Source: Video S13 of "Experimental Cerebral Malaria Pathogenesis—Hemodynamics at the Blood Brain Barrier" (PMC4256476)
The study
The authors use intravital confocal microscopy through a craniotomy in anaesthetised CBA/CaJ mice to compare blood cells and vessel walls in the brain cortex between two malaria infections: Plasmodium berghei ANKA, which causes experimental cerebral malaria, and P. yoelii 17XL, which causes very high parasitemia without neurological signs.

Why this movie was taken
It is the P. yoelii 17XL (hyperparasitemia) part of the monocyte comparison; such mice were imaged on day 5, with parasitemia above 50%. The vessel is a cortical postcapillary venule. Evans blue, injected intravenously, marks the vessel lumen (red); blood cells exclude it and appear dark, as streaks when they move with the bloodstream. PE-conjugated anti-CD14, also injected intravenously, is shown in green and reports CD14 exposed to the blood, used here as the monocyte marker. Single panel, 50 frames; the printed clock runs from 0.00 to 79.87 s, about 1.6 s per frame. Scale bar 20 µm.

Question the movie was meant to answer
Where is CD14 label found in this venule, on cells or on the vessel wall, and how do any labelled cells behave over time?

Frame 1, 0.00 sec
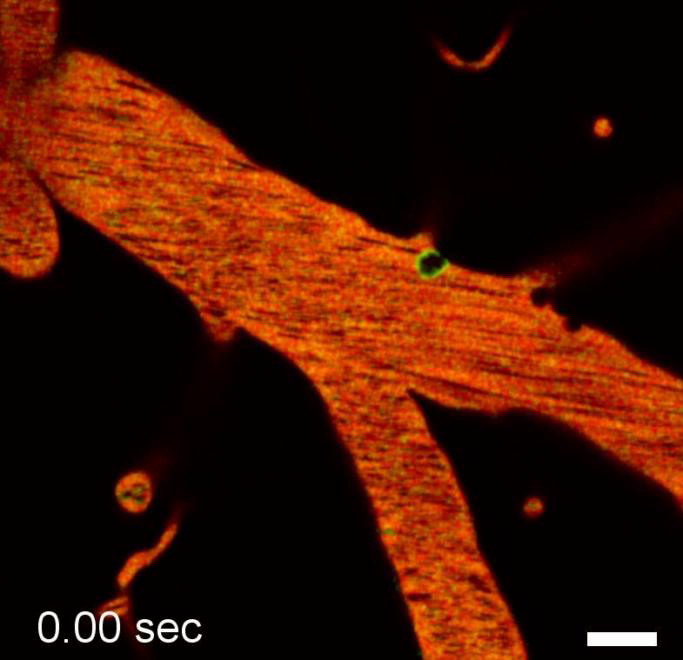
A cortical postcapillary venule collects blood from capillaries and smaller venules, and it is where leukocytes normally leave the stream to roll and stick, because shear is low and the endothelium can present adhesion molecules. Here Evans blue fills a trunk about 45 µm wide on one side of a junction, where a narrower trunk limb (about 28 µm) and a large branch (about 27 µm) join, with capillaries cut across or lengthwise nearby. CD14, a co-receptor for microbial products carried mainly by monocytes, is stained from the blood side, so the movie can test whether this hyperparasitemic but neurologically silent infection leaves CD14 on adherent cells, on endothelium, or on neither.

At the start the venule is perfused: red cells, probably more than half of them parasitized, are drawn into fine dark streaks along both trunk and branch. Evans blue stays within sharp vessel borders, with no obvious leakage. One cell, about 9 µm across, lies against the trunk wall with a CD14 rim around a dye-free interior, as expected for a surface-stained monocyte. Its crisp outline means it is slow or arrested; later frames must decide. Farther along the same wall, two smaller dark indentations without CD14 may be unlabelled attached cells. The endothelium shows no continuous CD14 lining.

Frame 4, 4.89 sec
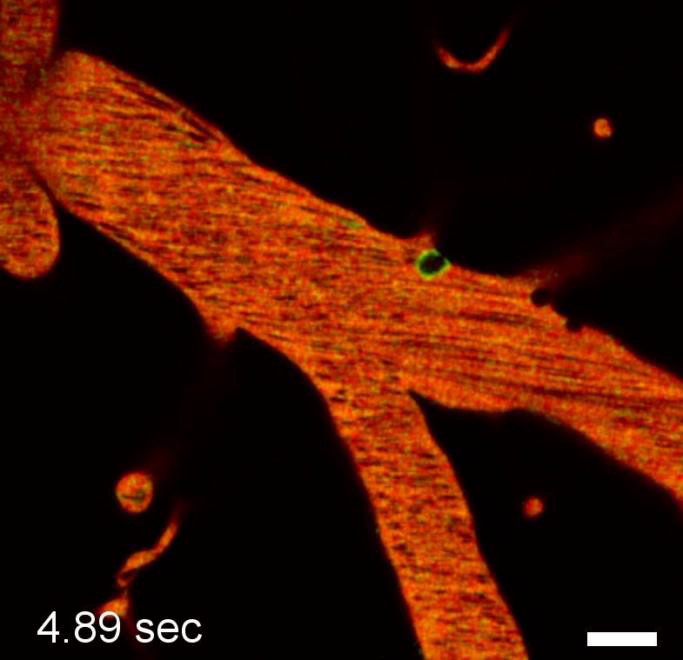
The CD14-labelled cell, presumably a monocyte, is holding firm against the bloodstream: over 4.9 s it stays at the same spot on the trunk wall, beside a small side-branch opening, while red-cell streaks change around it in every frame. Rolling leukocytes in other venules usually cover several to tens of micrometres per second, so a cell that shifts by less than about a micrometre here is better described as arrested. Integrins binding endothelial ICAM-1 or VCAM-1 probably hold it, though neither is labelled. It remains rounded, with no clear spreading or crawling.

The two unlabelled indentations are equally fixed, which fits adherent CD14-negative cells but also bulges of the wall itself. Nearby capillaries alternate between dye-filled and dark-centred profiles, so blood cells are still passing through them; one arrested monocyte is not blocking local perfusion. CD14 still does not line the endothelium.

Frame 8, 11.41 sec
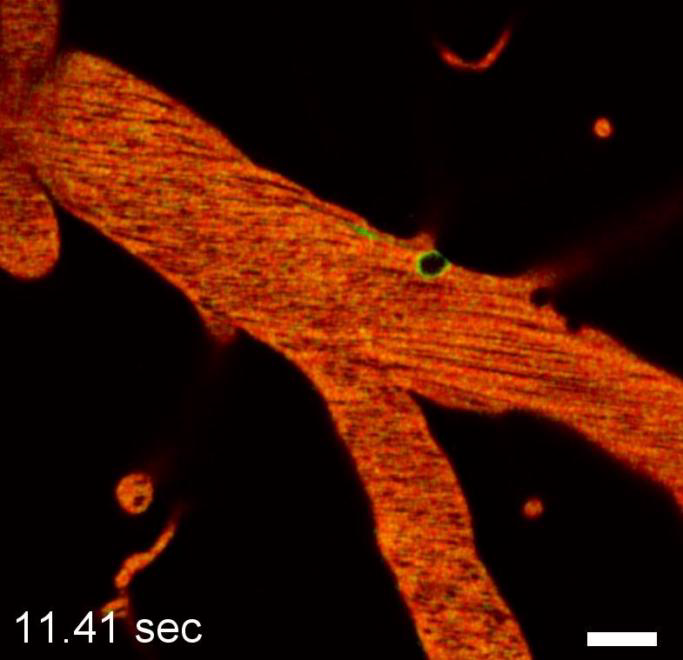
The arrested CD14-labelled cell is still held on the venule wall, now for 11.4 s in total, with the same rounded outline and no measurable slip, so its adhesion withstands the flow without visible spreading or crawling. Red-cell streaks keep changing along the trunk and branch, and dark cells come and go in the neighbouring capillary profiles, so perfusion continues around it.

A second CD14 signal now appears as a streak about 7 µm long, just inside the same wall and roughly 20 µm from the arrested cell. It was absent moments before, though a fainter fleck lay at nearly the same place at 4.89 s. The likeliest reading is labelled cells, probably monocytes, passing quickly close to the wall and smeared by the scan. A loosely tethered cell or fragment swinging through the focal plane could look similar. Its intermittence argues against a fixed endothelial CD14 patch; the wall elsewhere remains unlabelled.

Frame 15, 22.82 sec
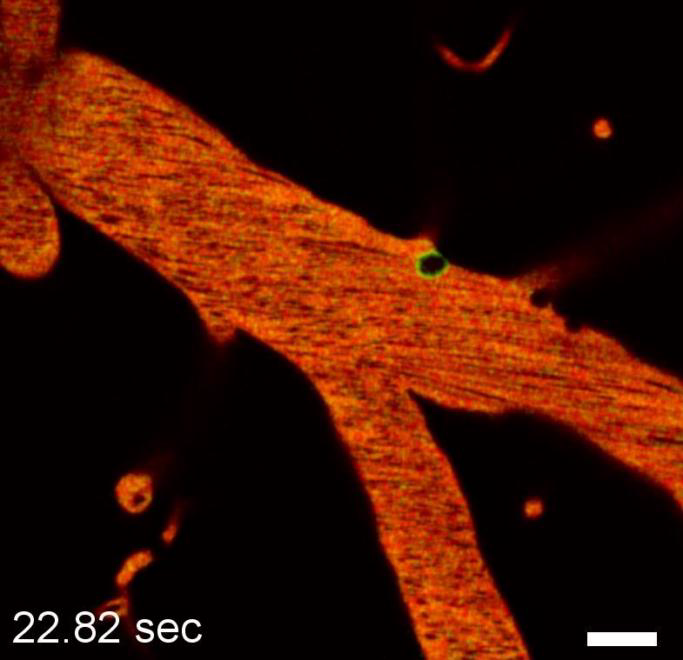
The CD14-labelled cell remains arrested, now for 22.8 s, although a train of unlabelled blood cells, probably red cells, swept the wall beside it early in this interval. At 13.04 s dark strands ran from the small side-vessel mouth next to the cell along the wall toward the trunk's wider end for more than 75 µm, and by 14.67 s dye had replaced them. The labelled cell did not slip measurably and keeps its rounded rim. Probably its adhesive bonds, or their continual replacement, balance the drag of the stream, but it has not progressed to visible flattening or crawling.

The second CD14 signal near the wall had gone by 13.04 s and has not returned at that site. This supports a passing labelled cell or fragment over a stable endothelial patch; no new cell has stuck and the wall remains unlabelled.

In a nearby capillary, the Evans blue column, continuous until 21.19 s, now has a dark gap of about 5–6 µm. A blood cell, probably a red cell, likely fills the narrow lumen there; whether it is in transit or lodged needs later frames.

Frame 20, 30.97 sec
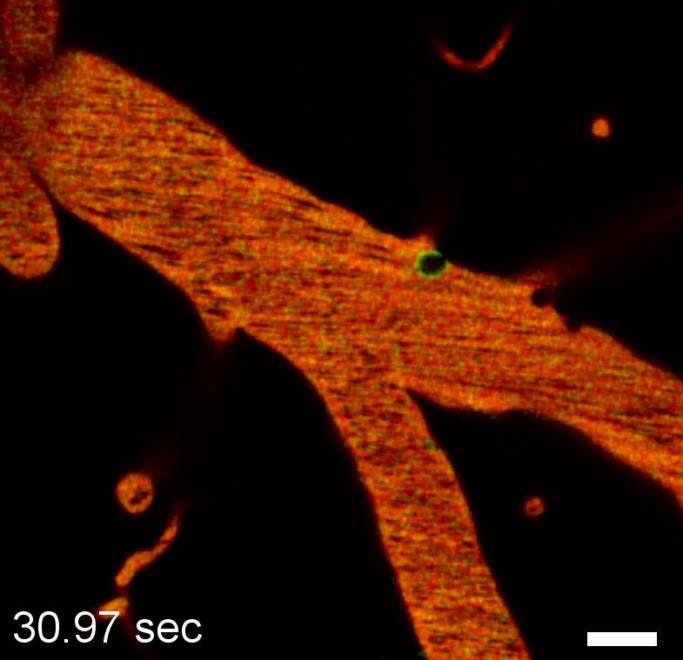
The monocyte-marker-positive cell stays arrested, now for 31 s, with its CD14 rim still round and no measurable slip, so its adhesion is stable but has not progressed to visible spreading or crawling.

The dark gap in the nearby capillary had closed by 24.45 s, and dye stays continuous there afterwards. The blood cell was therefore in transit, or held only briefly, rather than lodged.

A second, CD14-negative dark cell about 5–6 µm across appeared at 29.34 s, just beside the unlabelled indentation next to a side-vessel opening, and is gone by 30.97 s. Its compact, unsmeared profile means it was moving far more slowly than the streaking red cells. It may be an unlabelled leukocyte rolling or briefly tethered, or a red cell slowed as it entered from the side vessel. The original indentations remain fixed.

The CD14 channel brightens slightly across the whole lumen in this frame while Evans blue dims, so the faint CD14 tint and flecks, including those in the branch, report a change in signal level and not new label on cells. The endothelium still carries no continuous label.

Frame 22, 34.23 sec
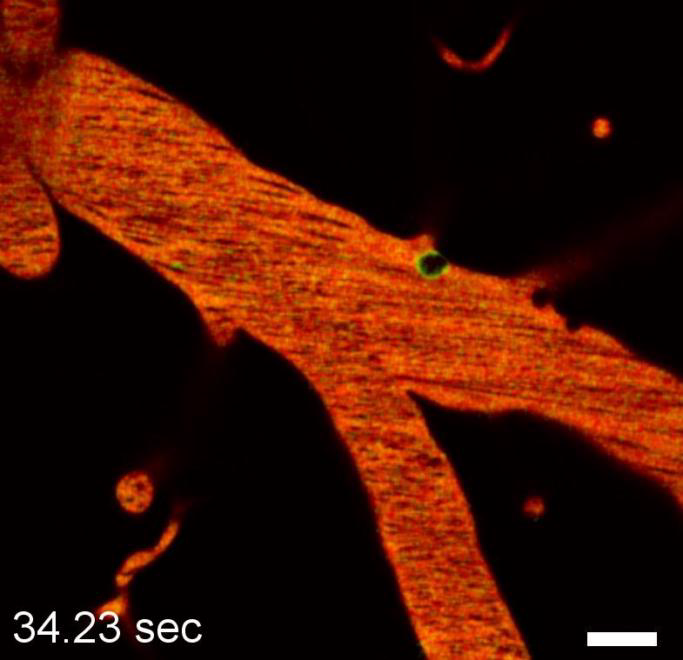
The CD14-labelled cell remains arrested at 34.2 s, with a round rim and no measurable slip, while no other labelled cell joins it. The adhesive state is therefore unchanged: one firm attachment, without visible spreading, crawling or recruitment of a neighbour.

CD14 label does appear briefly elsewhere in the trunk. A faint streak several micrometres long lay near the same wall, roughly 75 µm from the arrested cell, at 32.60 s and is gone now. A smaller fleck, about 3 µm, is now close to the opposite wall. Each occupies its site for only one frame, which fits labelled cells or fragments carried past in the blood. The small fleck could also be a cell edge clipped by the optical plane, and these signals cannot be linked as one travelling cell at 1.6 s per frame.

Red-cell streaks keep changing and the two unlabelled indentations stay fixed. The slow CD14-negative cell seen at 29.34 s has not reappeared, so it did not lodge there.

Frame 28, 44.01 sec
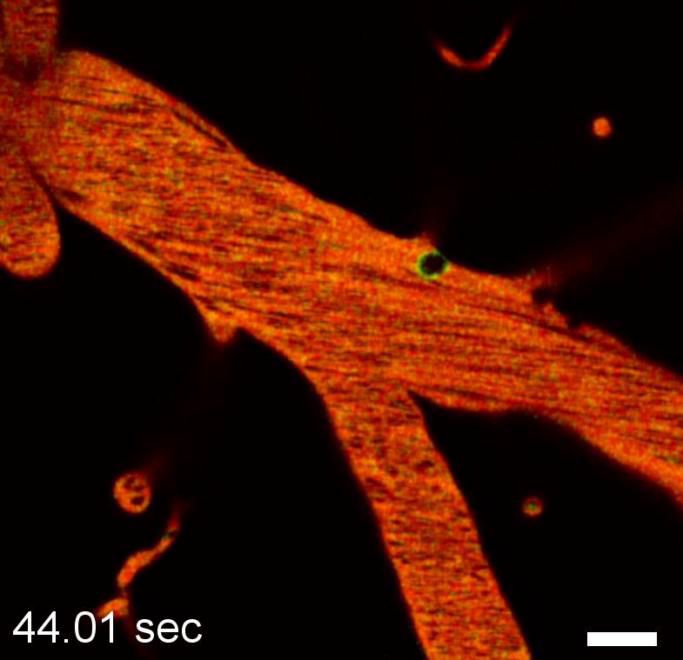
The CD14-labelled cell stays arrested through 44.0 s: its rim remains round, and it neither slips measurably nor spreads. Meanwhile the blood layer beside it alternates between dark red-cell streaks and a bright, cell-poor zone, most evident at 37.49 s and again now. Plasma-rich blood from the small vessel opening next to the cell may contribute, but the direction of flow there is not resolved. Its adhesion tolerates this changing contact with passing cells.

At 42.38 s another CD14 streak, about 5–6 µm long, lies just inside the same wall some 35–40 µm from the arrested cell, and it is gone by 44.01 s. That again fits labelled cells or fragments travelling near the wall without capture.

At a side-vessel opening on the opposite wall, rounded dark profiles at 40.75 and 42.38 s give way to dye, so unlabelled blood cells, probably red cells, slowed there without lodging. Capillary contents also keep changing, and the endothelium still has no continuous CD14 label.

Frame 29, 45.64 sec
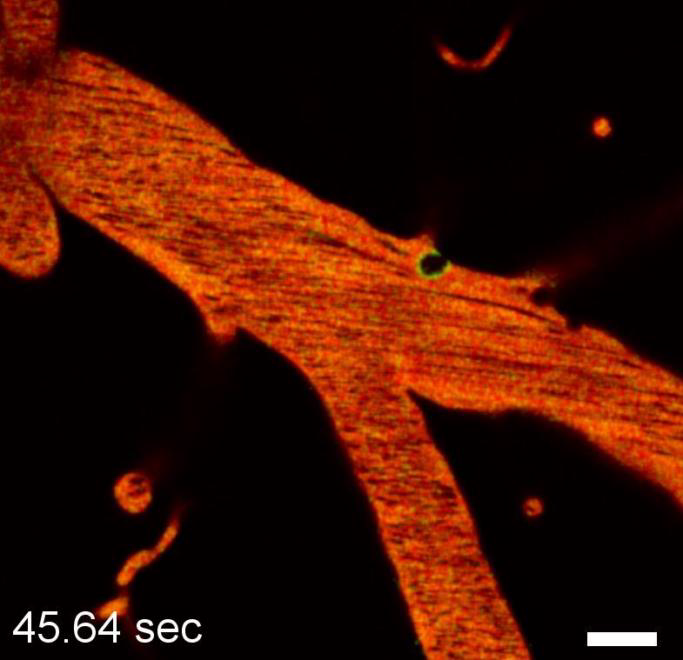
The opposite side vessel appears to be feeding plasma-rich blood into the trunk: at 45.64 s a bright, cell-poor band lies along the wall on the wider-end side of its mouth, where dark blood-cell streaks ran at 44.01 s. Such a layer, extending from the mouth in that direction only, suggests that this vessel drains toward the trunk's wider end, though flow itself is not resolved. Small dark profiles are back at its mouth.

The CD14-labelled cell remains arrested at 45.6 s, with no measurable slip or spreading. Its rim now looks weaker on the wall-facing side than on the lumen-facing side, but one frame cannot separate this from a slight change in focus, so it is not evidence of flattening. The cell-poor zone beside it at 44.01 s has partly refilled with dark blood-cell streaks, so that plasma-rich layer was transient and the adhesion again outlasts a change in its surroundings.

A very faint CD14 trace borders one dark streak roughly 35 µm away, too weak to call a passing monocyte. The contents of the nearby capillary profiles have changed, the unlabelled indentations stay in place, and the endothelium still has no continuous CD14 label.

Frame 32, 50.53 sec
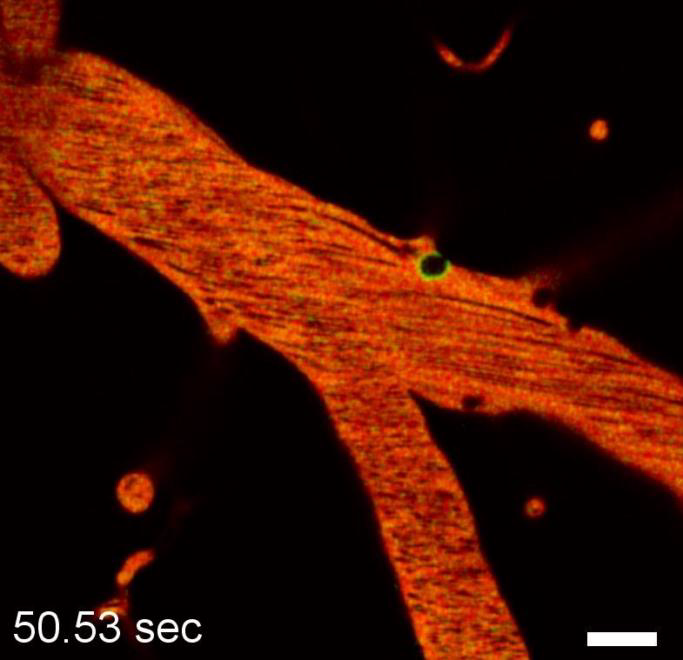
A CD14-negative cell, about 6–7 µm across, appears beside the venule wall opposite the arrested cell, in the narrower trunk limb almost 20 µm from the fork with the branch; it was absent at 48.90 s. Its compact profile means it is moving slowly or has just attached, unlike the streaking red cells. It could be an unlabelled leukocyte rolling or tethering in low shear beside the fork, or a slowed red cell; one frame cannot decide.

The CD14-labelled cell stays arrested, now for 50.5 s, while a dark strand of unlabelled blood cells again runs from the side-vessel mouth beside it along the wall for about 35 µm. Its wall-facing rim strengthened and weakened between frames, which supports a focus effect over flattening. A faint CD14 streak at 47.27 s, some 30 µm away near the same wall, was gone by 48.90 s, again fitting transit without capture.

At the opposite side-vessel opening, a dark cell seen at 48.90 s has cleared. One capillary has lost dye over about 13 µm. A dark profile was already entering that stretch at 48.90 s, and neighbouring vessels keep their outlines, so blood cells probably fill it. The endothelium remains without continuous CD14.

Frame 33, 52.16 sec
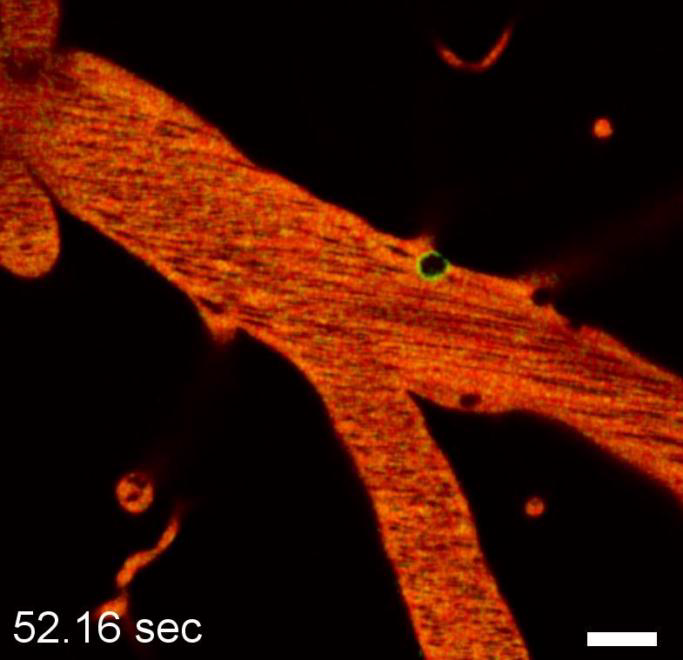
The CD14-negative cell near the wall opposite the arrested monocyte has stayed put: it lies within about 1 µm of its position at 50.53 s and is now a sharper oval about 6 µm long. Staying in place for 1.6 s while red cells still streak through midstream makes ordinary rolling or free transit unlikely. A thin layer of Evans blue separates it from the wall in this plane, so it may be tethered above or below the plane. It could equally be a leukocyte or red cell lingering in slow flow beside the branch junction, and one interval cannot separate these.

The CD14-labelled cell remains arrested and round at 52.2 s, with its wall-facing rim again visible, as a focus effect would allow.

The capillary that had lost dye is filled again along its whole dark stretch of about 13 µm, so blood cells passed through it without blocking it. No new CD14 lining has appeared on the endothelium.

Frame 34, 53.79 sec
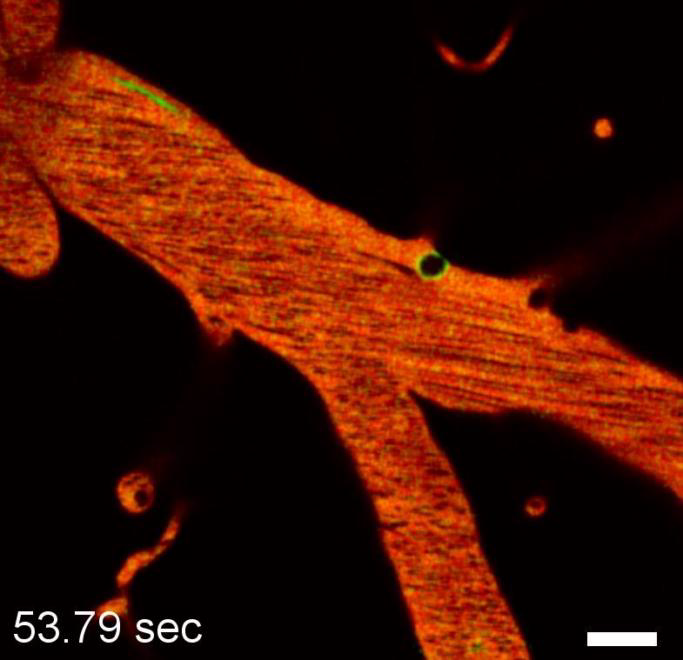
The CD14-negative cell beside the branch junction has let go or left the focal plane: dye fills its place at 53.79 s, after it held still at 50.53 and 52.16 s. It lingered for less than about 5 s, which fits a brief tether or a cell delayed in slow flow and rules out lasting arrest there.

Meanwhile the strongest passing CD14 signal so far appears near the arrested cell's wall, almost 100 µm away along the trunk. It is a narrow streak about 20 µm long, absent 1.6 s earlier. It runs parallel to the wall, more steeply than the flatter red-cell streaks in midstream, which suits a labelled cell, probably a monocyte, carried in the slower near-wall layer and drawn out during the scan; only later frames can exclude label on the wall.

The labelled monocyte stays arrested and round at 53.8 s as a dark blood-cell streak skirts its edge. Capillary contents have changed again, so perfusion continues.

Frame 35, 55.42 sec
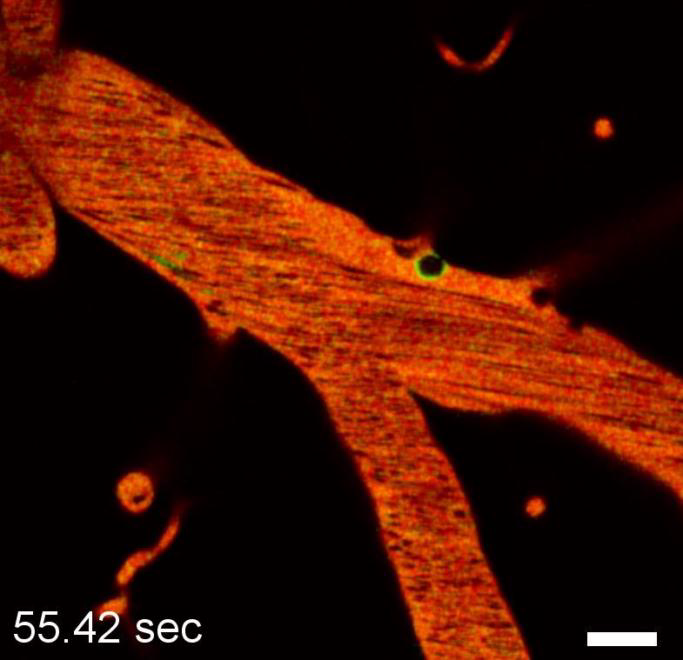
An unlabelled blood cell is now pausing beside the arrested monocyte, at the mouth of the small side vessel. A dark, cupped profile about 6 µm wide, without a CD14 rim, lies some 9 µm from the monocyte's centre, where dye filled the lumen at 53.79 s. Its compact shape means it moves far more slowly than the midstream streaks. It is probably a red cell slowed as it enters the trunk, or perhaps a CD14-negative leukocyte tethering in the low shear beside the bound cell; later frames can separate brief delay from capture.

The 20 µm CD14 streak has gone, leaving no label on that wall, so it was a passing labelled cell or fragment rather than endothelial staining. A fainter streak, about 9 µm long, now lies near the opposite wall and cannot be linked to it.

The monocyte remains round and unslipped at 55.4 s, and changing capillary contents show that local perfusion continues.

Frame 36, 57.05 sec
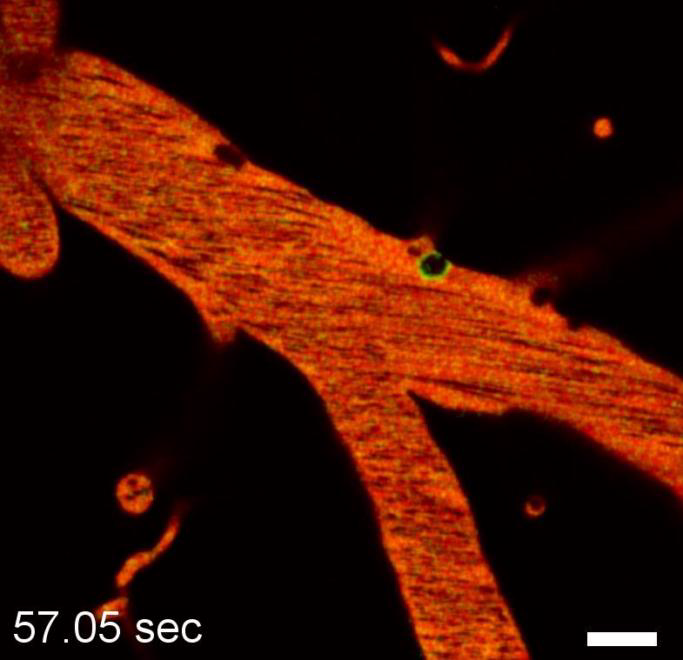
An unlabelled cell, about 9 by 6 µm, has appeared against the same wall as the arrested monocyte, roughly 65 µm away toward the wider end of the trunk. Its compact outline, unlike the midstream streaks, suggests that it is rolling or briefly held. The two vessels merge into this wider trunk, so that end is probably downstream. The cell that sat at the small side-vessel mouth at 55.42 s has left that exact spot; if this is the same cell, it covered nearly 60 µm at about 35 µm/s, a plausible rolling speed. One interval cannot prove identity, and a slowed red cell remains possible. A smaller dark profile, about 4 µm, now occupies the mouth, fitting cells entering one after another or the first cell partly out of focus.

The CD14-labelled cell remains arrested at 57.1 s; its apparent shift of about 1 µm and rougher rim are too small to call slip or spreading. The CD14 streak near the opposite wall has gone, again fitting transit, and the endothelium remains without continuous label.

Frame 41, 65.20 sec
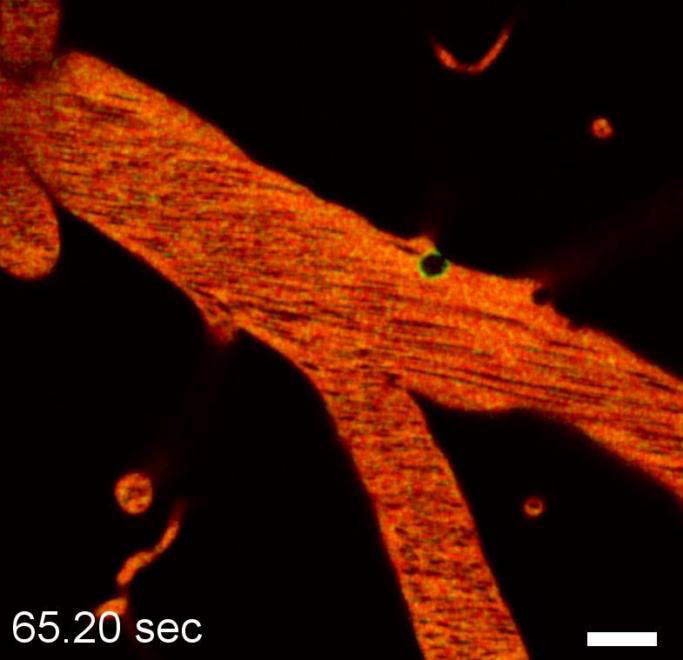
The unlabelled cell beside the wall, about 65 µm from the monocyte, was not captured: it had gone by 58.68 s, so it stayed there for less than about 3.3 s. By 63.57 s, long blood-cell streaks swept past that site, showing free flow along the wall. Rolling or slowed transit remains possible, and its suggested origin at the side-vessel mouth is untested.

That mouth cleared by 58.68 s, but compact dark profiles lay about 13 µm from the monocyte at 61.94 s and about 28 µm away at 63.57 s, both toward the wider trunk. A streak now trails from the mouth in the same direction. Together these suggest, without proving flow direction, that the side vessel drains into the trunk and releases unlabelled cells, probably red cells, into a slower wall layer.

The CD14-labelled monocyte remains arrested and round at 65.2 s, its apparent 1 µm shift at 57.05 s not having developed into slip. No labelled cell joins it, and the endothelium still lacks continuous CD14.

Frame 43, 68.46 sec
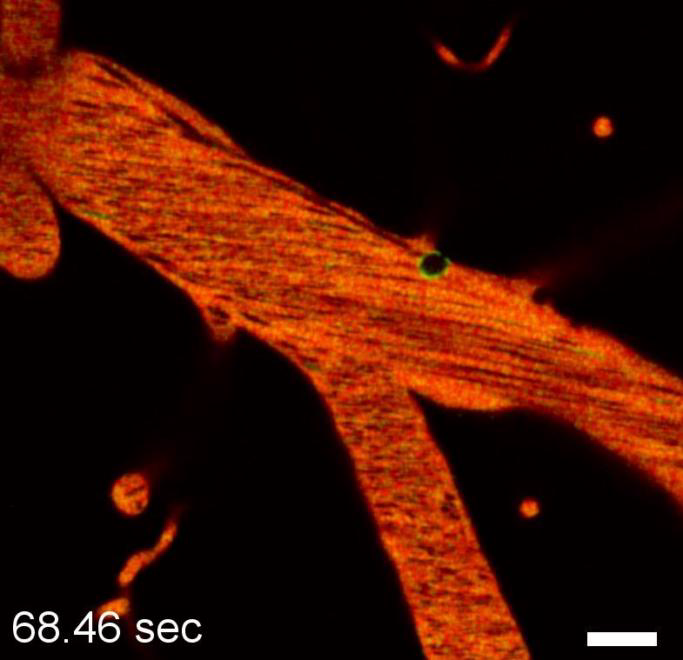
Unlabelled blood cells, probably mostly red cells, now fill the wall layer between the small side-vessel mouth beside the monocyte and the trunk's wider end. A short streak at the mouth at 65.20 s was followed by streaks farther along at 66.83 s, then by nearly continuous dark strands over about 100 µm. This strengthens the view that the side vessel drains toward the wider end, its cells staying in a near-wall lane before mixing, though individual cells cannot be tracked.

At the opposite side-vessel opening, a rounded CD14-negative profile about 6 µm wide occupies nearly the same place at 66.83 and 68.46 s: one cell briefly held, or successive slow cells.

Of the two unlabelled wall indentations, the one farther from the monocyte has been filling with dye step by step and is now nearly level with the wall, while the nearer one keeps its notch. The out-of-focus side vessels nearby dim over the same period, so slow focal drift is at least as likely as a cell letting go.

The labelled monocyte remains arrested and round at 68.5 s. A faint CD14 streak some 50 µm away is newly visible, probably material in transit. Both round capillary profiles have refilled with dye, consistent with continued cell passage.

